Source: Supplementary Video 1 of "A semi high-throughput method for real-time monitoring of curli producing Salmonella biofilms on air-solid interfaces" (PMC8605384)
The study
The authors develop a 6-well agar plate assay in which a fluorescent tracer in the agar reports extracellular matrix, so that biofilms on a solid surface can be followed live without being disrupted.

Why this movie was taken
It is the real-time recording of one well. A drop of wild-type Salmonella Enteritidis 3934 carrying a GFP plasmid (wt-p2777) was placed at the centre of salt-free LB agar containing EbbaBiolight 680 and kept at 28 °C in an automated microscope (1.25x objective). Green is GFP made by the bacteria. Red is EbbaBiolight 680, which is almost non-fluorescent until it binds its target, here curli amyloid fibrils of the matrix. Both are overlaid on brightfield (grey). Single panel, seen in the horizontal plane; the whole well is stitched from tiles, hence the grid in the background. Images every 2 h; printed clock (h:min:s) from 0:00:00 to 67:59:59. Scale bar 10000 µm.

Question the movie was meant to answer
How are bacterial growth and curli related in time and space as a colony develops on agar?

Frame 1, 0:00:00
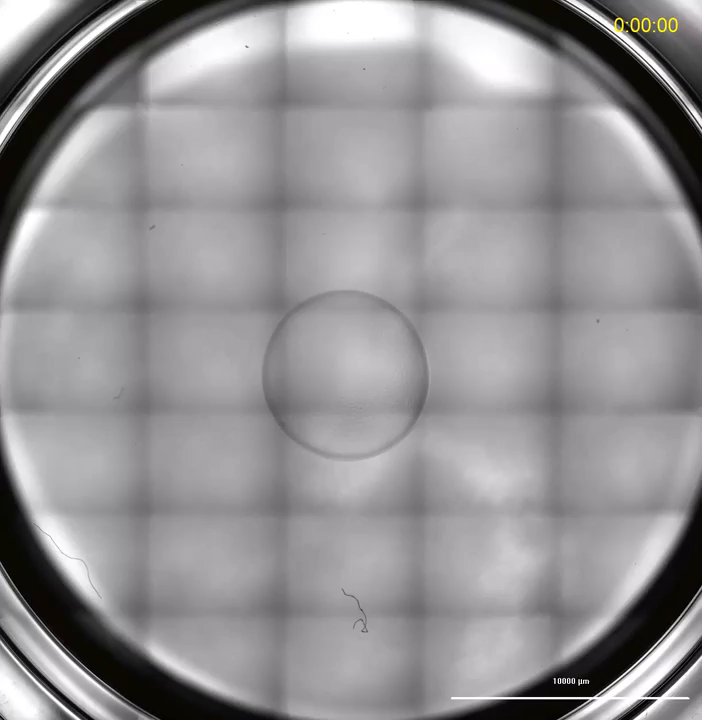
Salmonella Enteritidis is about to turn from a drop of separate cells into a surface colony held together by matrix. On agar, the cells divide using nutrients drawn from below and oxygen from above, so crowding soon creates gradients between the colony's edge, centre and depth. From other work, low salt, temperatures below about 30 °C and slowing growth favour the regulator CsgD, which switches on the curli genes. CsgA subunits are then secreted and polymerise on the CsgB nucleator into amyloid fibres at the cell surface; CsgD also promotes cellulose production. The salt-free agar at 28 °C therefore permits curli. GFP will report the accumulating bacteria, though its brightness also depends on expression and on oxygen for chromophore maturation, while EbbaBiolight 680 will report curli. Comparing them asks whether matrix appears along with growth or after it, and where.

At time zero the population is still an inoculum. The drop occupies a smooth disc about 7 mm across, its outline probably the refracting edge of the liquid or its footprint. Neither GFP nor EbbaBiolight is detectable, so the bacteria are presumably too sparse to register at this magnification, and no curli network has yet accumulated to a visible level.

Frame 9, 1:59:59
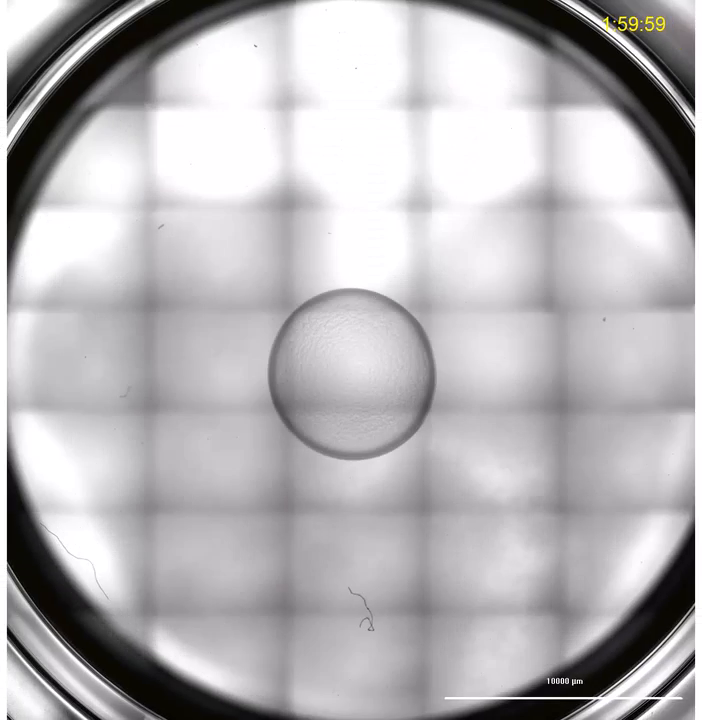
The inoculum is probably becoming a continuous layer of cells on the agar, while its edge has not yet begun to advance. The formerly smooth disc now has a fine, rippled grain across its interior and a thicker, darker rim, yet it is still about 7 mm wide. Water soaking into the agar and evaporating would leave the bacteria settled on the surface. At 28 °C, two hours allow a lag and perhaps a few divisions, so the grain could be patchy deposition, early microcolonies or both. The rim may hold more cells, carried outward as the drop dried, but a steeper edge bending the light would look similar; the brightfield lighting also changed, so darkness cannot be read as cell number.

GFP and EbbaBiolight remain undetectable. The bacteria now leave a visible texture before any measurable reporter or curli signal, which fits matrix not yet having accumulated, though low-level curli could go unseen.

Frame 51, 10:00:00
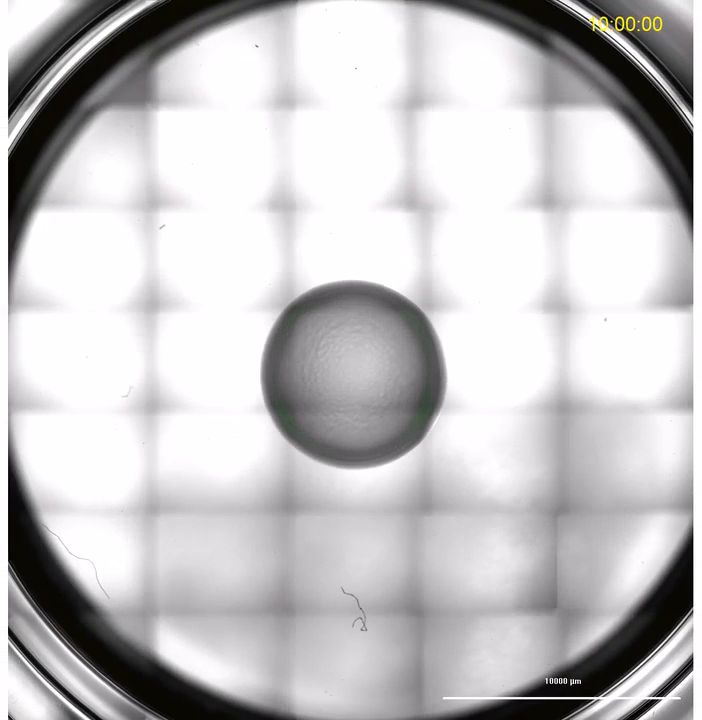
The Salmonella have moved from settling to growing: the colony now expands outward and thickens. Its edge is already advancing between 2 and 4 h and keeps a steady pace, bringing the diameter from about 7.2 to 7.9 mm, roughly 40–45 µm per hour at the front and nearer 60 by the end. Any lag at 28 °C was therefore short. This slow, smooth, rounded advance fits dividing cells pushing outward, perhaps helped by osmotic water uptake, rather than swarming. The colony also darkens against an increasingly bright background, as expected when more cells scatter light. The darkest band stays where the drop's rim lay while the edge moves out ahead of it, so most biomass probably builds there, though a sloping edge also bends light. The earlier ripples remain in the centre.

GFP becomes just detectable near 8 h and clearer by 10 h, in the peripheral band behind the outermost edge. Enough reporter has probably now accumulated and matured there; its patchiness follows the tile seams, so it need not mean local differences in expression. EbbaBiolight remains undetectable, so visible growth and GFP precede detectable curli.

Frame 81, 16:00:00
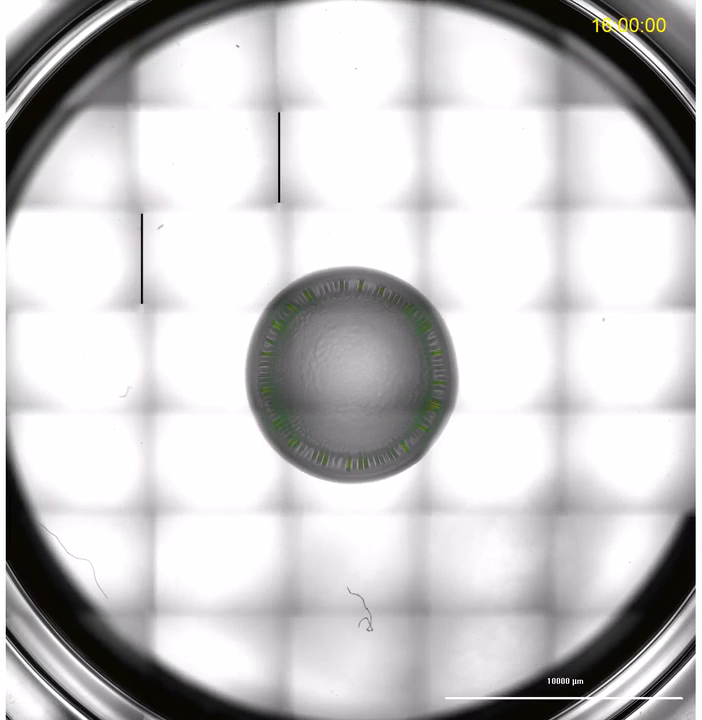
The colony has started to buckle: a ring of regularly spaced radial folds forms around the old drop margin, while the front keeps spreading. A concentric line appears inside the rim by 12 h, faint striations by 14 h and distinct folds by 16 h. Spokes imply compression around the circumference. Probably cells keep dividing in a cohesive layer that adheres to the agar and neighbouring cells, so excess material rises out of plane. In Salmonella, curli production has been reported as essential for such radial structures (cited in PMC11305213).

The diameter grows from about 7.9 to 9.0 mm, roughly 95 µm per hour at the front, faster than before. The newest outer band is still smooth, so folding occurs in older biomass, not at the leading edge.

GFP brightens sharply in discrete folds at 16 h, and EbbaBiolight becomes detectable in those same folds at the same time. The diffuse GFP band beside them has no EbbaBiolight, so the new signal is not simply spill-over from GFP. Detectable curli therefore arrives 6–8 h after detectable GFP and within about 2 h of buckling. Stacking cells and matrix into folds would raise both signals together, so curli may already have been present below the detection limit in the flat layer and helped bind it.

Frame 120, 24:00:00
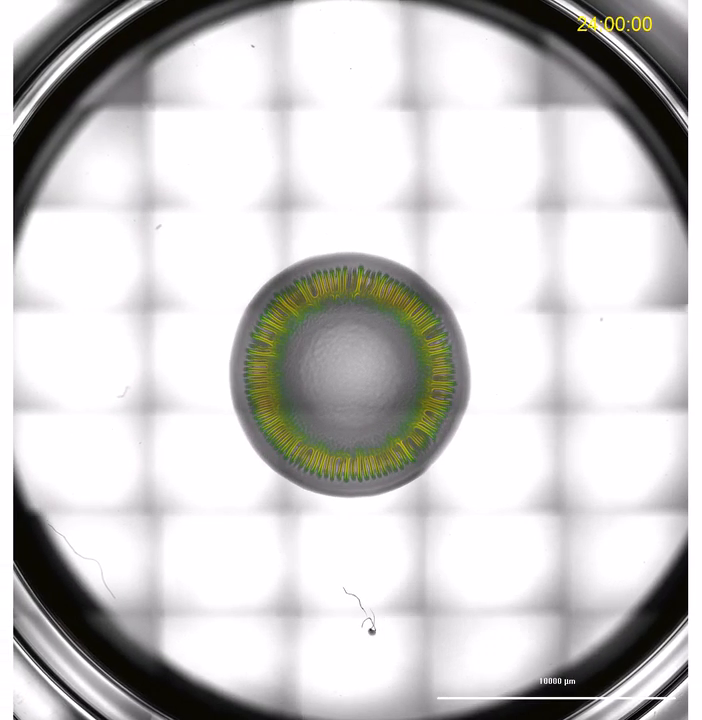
The colony is now visibly building up curli, chiefly in biomass that has folded. EbbaBiolight, first seen in a few folds at 16 h, spreads with GFP to most of them by about 18 h, then strengthens and becomes nearly continuous around the ring by 24 h. Since diffuse GFP was detectable at 8–10 h, curli lags it here by roughly 6–8 h. Space repeats this order: the outer fold tips and diffuse inner fringe show mainly GFP, while EbbaBiolight concentrates between them. Probably, cells left behind the front slow as nutrients and oxygen fall, CsgD rises, and fibres accumulate. Fold thickness could boost both signals, and the probe has a detection threshold.

The diameter grows from about 9.0 to 10.1 mm, or 70 µm per hour at the front, slightly slower than before. Folds lengthen outward at a similar pace, keeping a smooth, unlabelled margin ahead, and wrinkling and GFP also spread inward. The centre remains unfolded and unlabelled, so age alone does not predict curli; local biomass and growth conditions probably matter.

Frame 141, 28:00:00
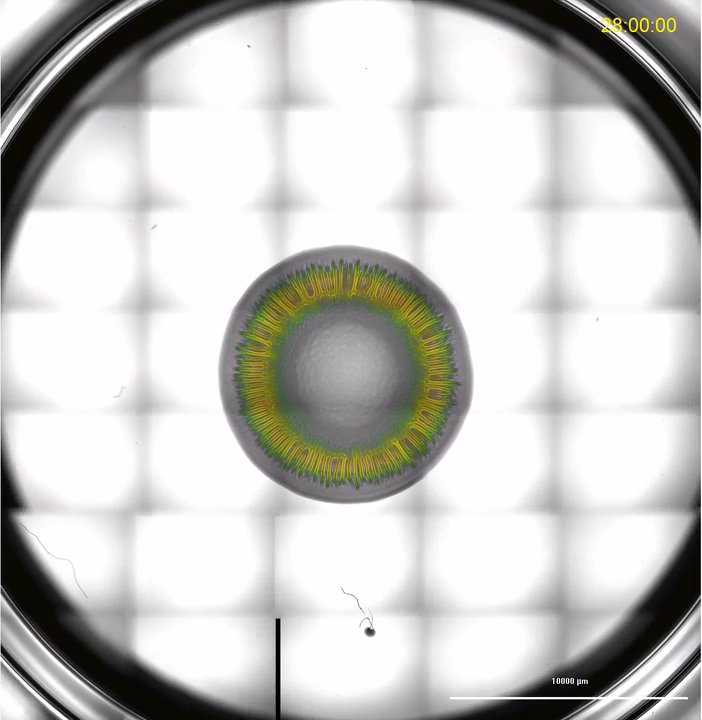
The biofilm keeps adding new folded, curli-bearing biomass at its outer side, with expansion, buckling and curli deposition moving outward as successive zones. The front still advances about 75 µm per hour (diameter roughly 10.1 to 10.7 mm), and the fold tips follow at nearly the same pace, so the smooth, unlabelled margin stays about 0.6 mm wide. Cells there are probably still too thin a layer, or too weakly bound by matrix, to buckle or give detectable signal.

EbbaBiolight strengthens within the ring and extends along the folds, but the newest tips, roughly 0.2 mm, remain GFP-dominated. At this speed, curli becomes detectable about 2–3 h after folding. In the first folds, it appeared within about 2 h of the earliest striations, so the delay is similar or slightly longer. The tips also become uneven and pointed, perhaps because new folds insert as the circumference grows. Inward, the labelled fringe barely moves and the centre stays unfolded, so curli is now spreading mainly outward.

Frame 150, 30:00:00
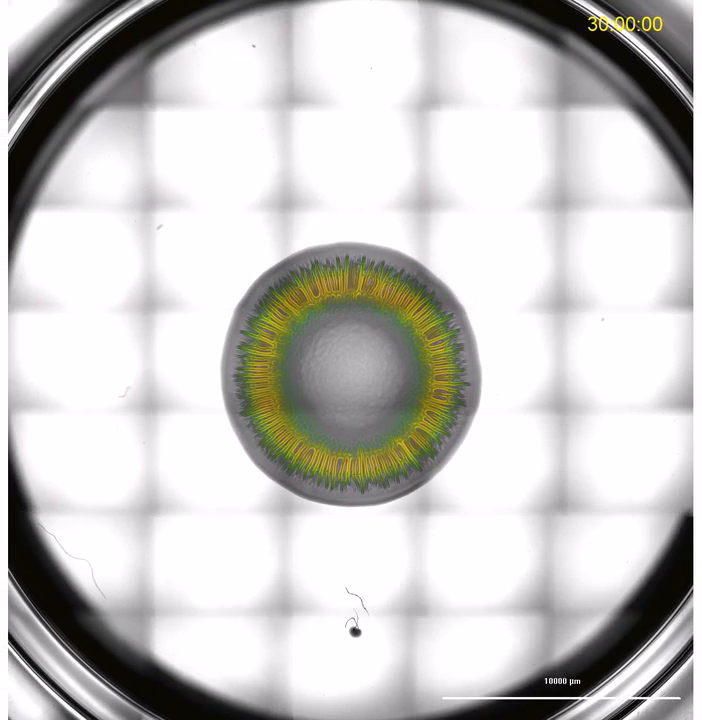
The biofilm keeps expanding by the same sequence, with no sign yet that curli halts its spread. The front advances about 60–70 µm per hour (diameter roughly 10.7 to 11.0 mm), and the folds lengthen behind it, leaving the smooth margin about as wide as before. The newest fold tips are dark in brightfield with only weak GFP, and EbbaBiolight trails further back. This suggests that the layer buckles first, then accumulates enough cells and mature GFP to be detected, and then enough curli. Some low-level matrix must probably already bind the tips for them to fold.

Inside the ring, a faint GFP haze broadens a little toward the centre, with little EbbaBiolight and no distinct folds. The inner cells may be slowly thickening or gaining mature GFP, although light scattered from the bright ring could add to it. The centre remains unfolded and without clear curli signal, so curli still builds mainly within and outward along the existing folds.

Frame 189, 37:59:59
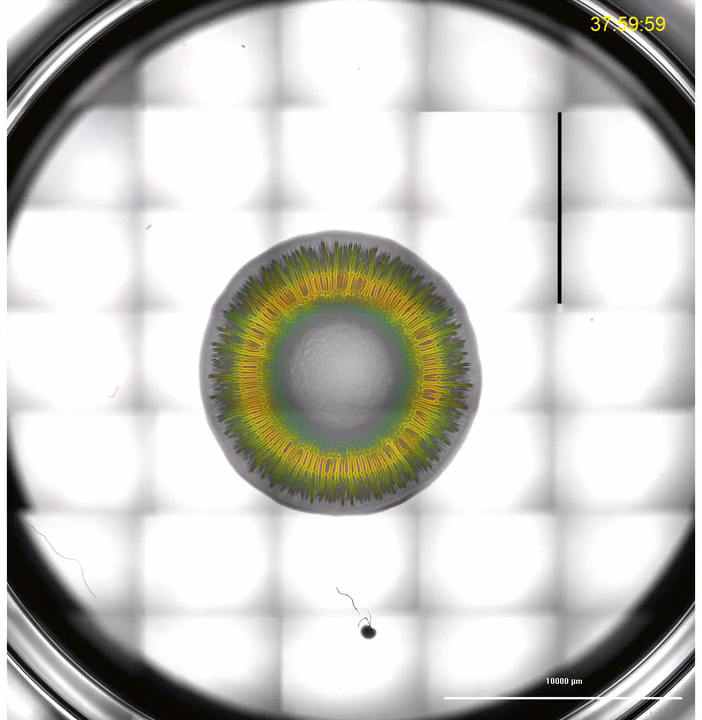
The older biofilm is now fixed in place, and growth adds new folds around it faster than they acquire strong curli signal. Individual loops in the first-formed ring can be recognised throughout and hardly move, so expansion comes from the periphery rather than from the whole sheet sliding outward. The diameter grows from about 11.0 to 11.9 mm, a front speed near 60 µm per hour. The fold tips advance slightly faster, narrowing the smooth margin to roughly 0.45 mm, while finer folds crowd between the older ones and the edge becomes faintly scalloped.

EbbaBiolight stays strongest in the first-formed ring, but it also builds steadily outside it: just beyond the ring it rises about fourfold, and its detectable limit keeps moving outward, about 0.2 mm and 3 h behind the fold tips. Curli therefore starts on schedule in the young folds. What lengthens is the time to reach strong signal, so the zone where GFP outweighs EbbaBiolight widens from about 0.6 to over 1 mm. Newer folds may be thinner, make curli more slowly or receive less tracer. The centre remains unfolded and without clear curli.

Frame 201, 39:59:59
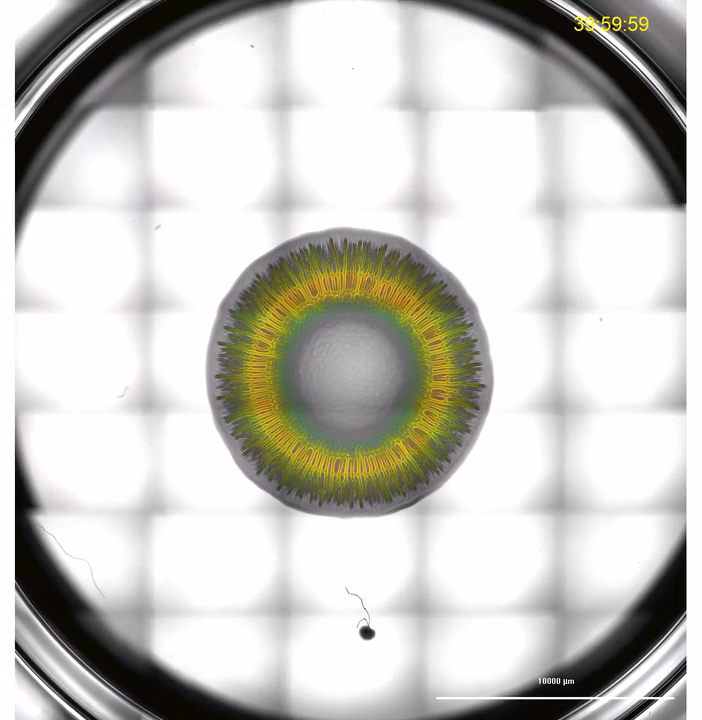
The biofilm continues at nearly the same pace, with new biomass added at its rim while the older folded ring stays in place. The diameter grows from about 11.9 to 12.1 mm, a front speed near 50–60 µm per hour, so neither nutrient depletion nor matrix has yet stopped the spread. The fold tips advance at least as fast, and the smooth margin is now about 0.4 mm wide. Buckling is thus reaching slightly closer to the front, perhaps because the slowing edge gives cells more time to thicken and bind together before being left behind.

EbbaBiolight remains strongest in the first-formed ring, where the same loops persist and the signal is now almost level. Farther out it is still climbing: averaged around the young fold zone it gains roughly half within these two hours, faster than GFP there. Curli production has therefore shifted outward, from a maturing ring to the folds left behind most recently. The newest tips stay dark with weak GFP, so folding still precedes strong curli signal. The unchanged, unfolded centre suggests that its cells have little net growth or detectable curli production, despite being among the oldest biomass.

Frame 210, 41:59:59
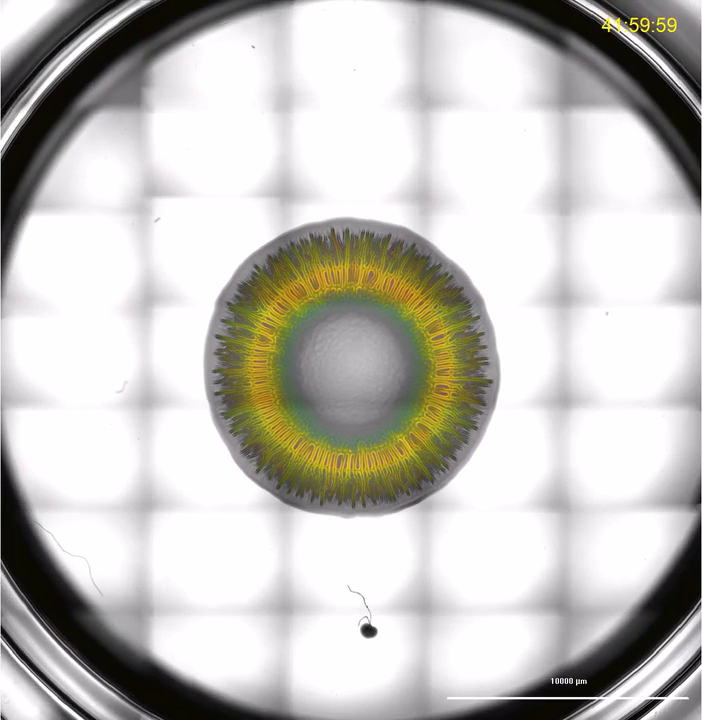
The biofilm is still growing at its rim, and curli keeps building up all around its younger folded zone. EbbaBiolight there gains roughly another 40% in these two hours and rises in every sector, while GFP gains less, so the balance has moved from GFP-dominated to roughly even. The widening gap between folding and strong curli signal thus reflects slower accumulation rather than outer cells unable to make curli. Those cells may be slowing as the front leaves them behind, which would favour CsgD. The few spots that look conspicuously tinted among the outer folds stand out mainly because GFP is weak there, so they need not hold more curli than their neighbours.

The diameter grows from about 12.2 to 12.3 mm, a front speed near 50 µm per hour, and the fold tips keep pace, leaving the smooth margin near 0.4 mm. The old loops persist within the first ring; small overall displacements come from altered tile stitching, not colony movement. The centre remains unfolded, without clear curli signal.

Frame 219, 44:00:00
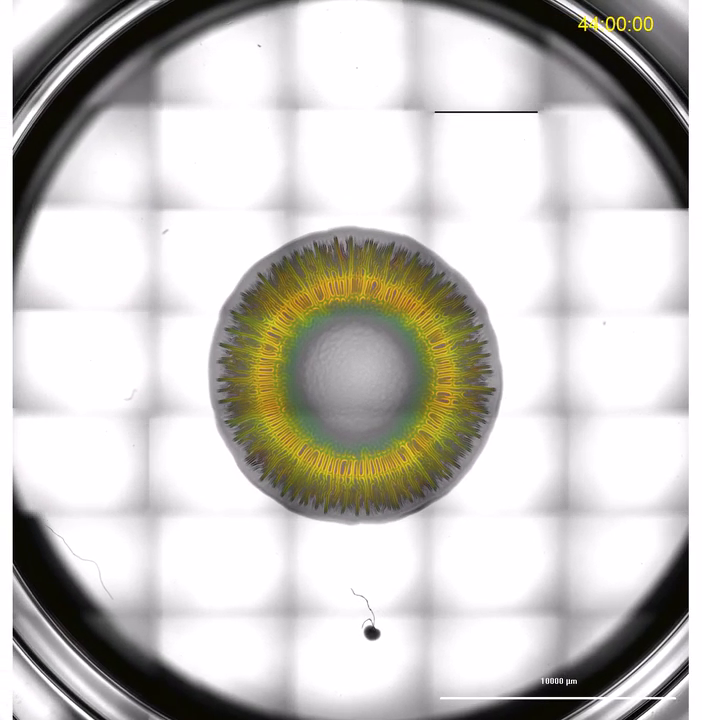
The biofilm keeps growing at its rim, and its younger folds keep gaining curli. EbbaBiolight in the outer zone rises by about a third in two hours, in all sectors, and now matches or exceeds GFP across most of them. This supports delayed accumulation there rather than an inability to make curli. The first-formed ring remains the main curli-bearing zone but gains almost nothing, so matrix there may be nearing a plateau, or the amount of probe may be limiting; its signal is not saturated on the display.

Measured against the scale bar, which changed with the stitching, the diameter grows from about 12.3 to 12.5 mm. The front therefore still moves at roughly 50 µm per hour, so curli accumulates without any clear slowing of spread. The fold tips keep pace, leaving the smooth margin near 0.4 mm. The old loops and the unfolded, curli-poor centre are unchanged.

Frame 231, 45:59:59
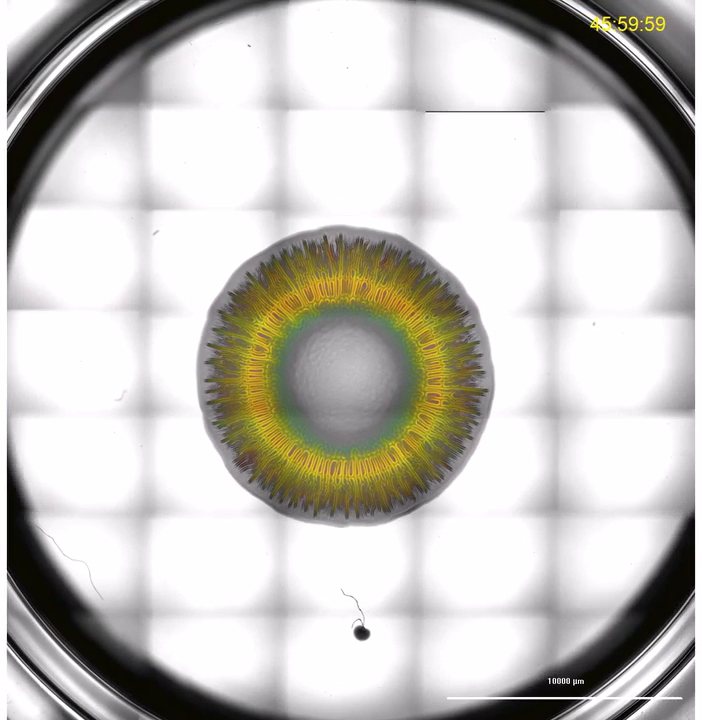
The biofilm is building curli throughout its younger folded zone, while its rim keeps growing. EbbaBiolight gains about another 30% there, again in all sectors, and GFP gains about half as much. A few outer patches now stand out, most clearly a cluster of fine, crowded folds where the colony margin is slightly flattened. They stand out because they lack GFP: EbbaBiolight in that cluster is no stronger than elsewhere at the same distance from the centre, and probably weaker, whereas GFP is only about a third of its usual level. Elsewhere, sectors rich in one signal tend to be rich in the other, as thicker folds would produce. A local lineage may express less GFP, perhaps through plasmid loss, or its cells may be thinner and grow poorly; the frames cannot separate these.

The diameter grows from about 12.5 to 12.7 mm, a front speed still near 50 µm per hour. Fold tips keep up, leaving a margin near 0.35–0.4 mm. The first ring and the unfolded centre show no clear change.

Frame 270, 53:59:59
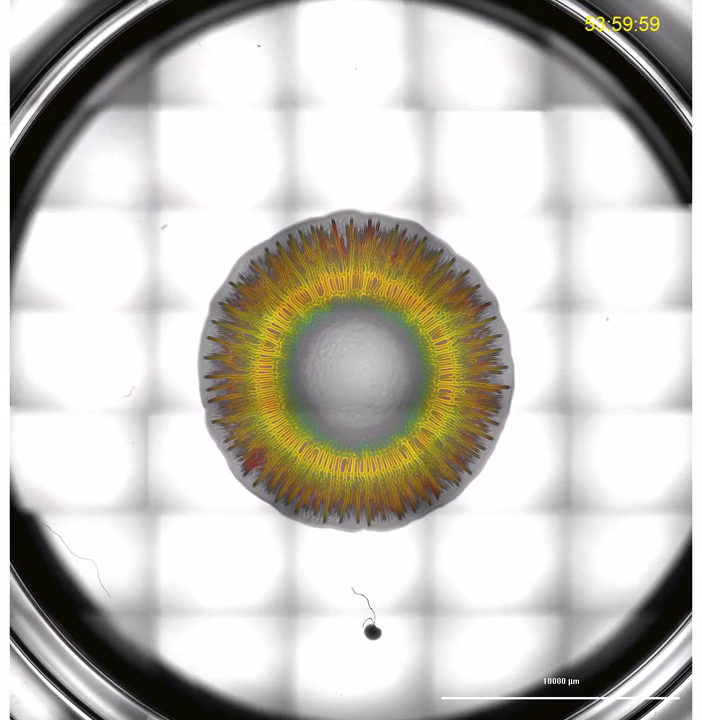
The younger folds have now become a broad curli-rich zone. EbbaBiolight there, already present all around, gains a further two thirds between 46 and 54 h. Slow but general accumulation is therefore well supported, and a lasting inability to make curli or obtain tracer there becomes unlikely. Only the newest tips stay dark and weakly labelled.

GFP rises only about half as much. From about 48 h the outer folds carry more EbbaBiolight relative to GFP than the first ring, whose balance hardly changes, so added biomass alone cannot explain the gain. Probably, slowing cells activate CsgD while making less GFP, or low oxygen limits GFP maturation. The GFP-poor fold cluster now also exceeds its neighbours in EbbaBiolight.

The front advances about 40 µm per hour (diameter roughly 12.7 to 13.4 mm), slower than before, as curli builds. The edge becomes more lobed; a notch lies beside that cluster, but the margin was already indented there before EbbaBiolight rose, so curli need not cause it.

The inner side is now losing signal. The diffuse GFP haze inside the first ring fades and retreats outward, and the unfolded centre becomes more transparent. Its cells may be degrading GFP, dying or thinning, or the surface may be flattening as it dries.

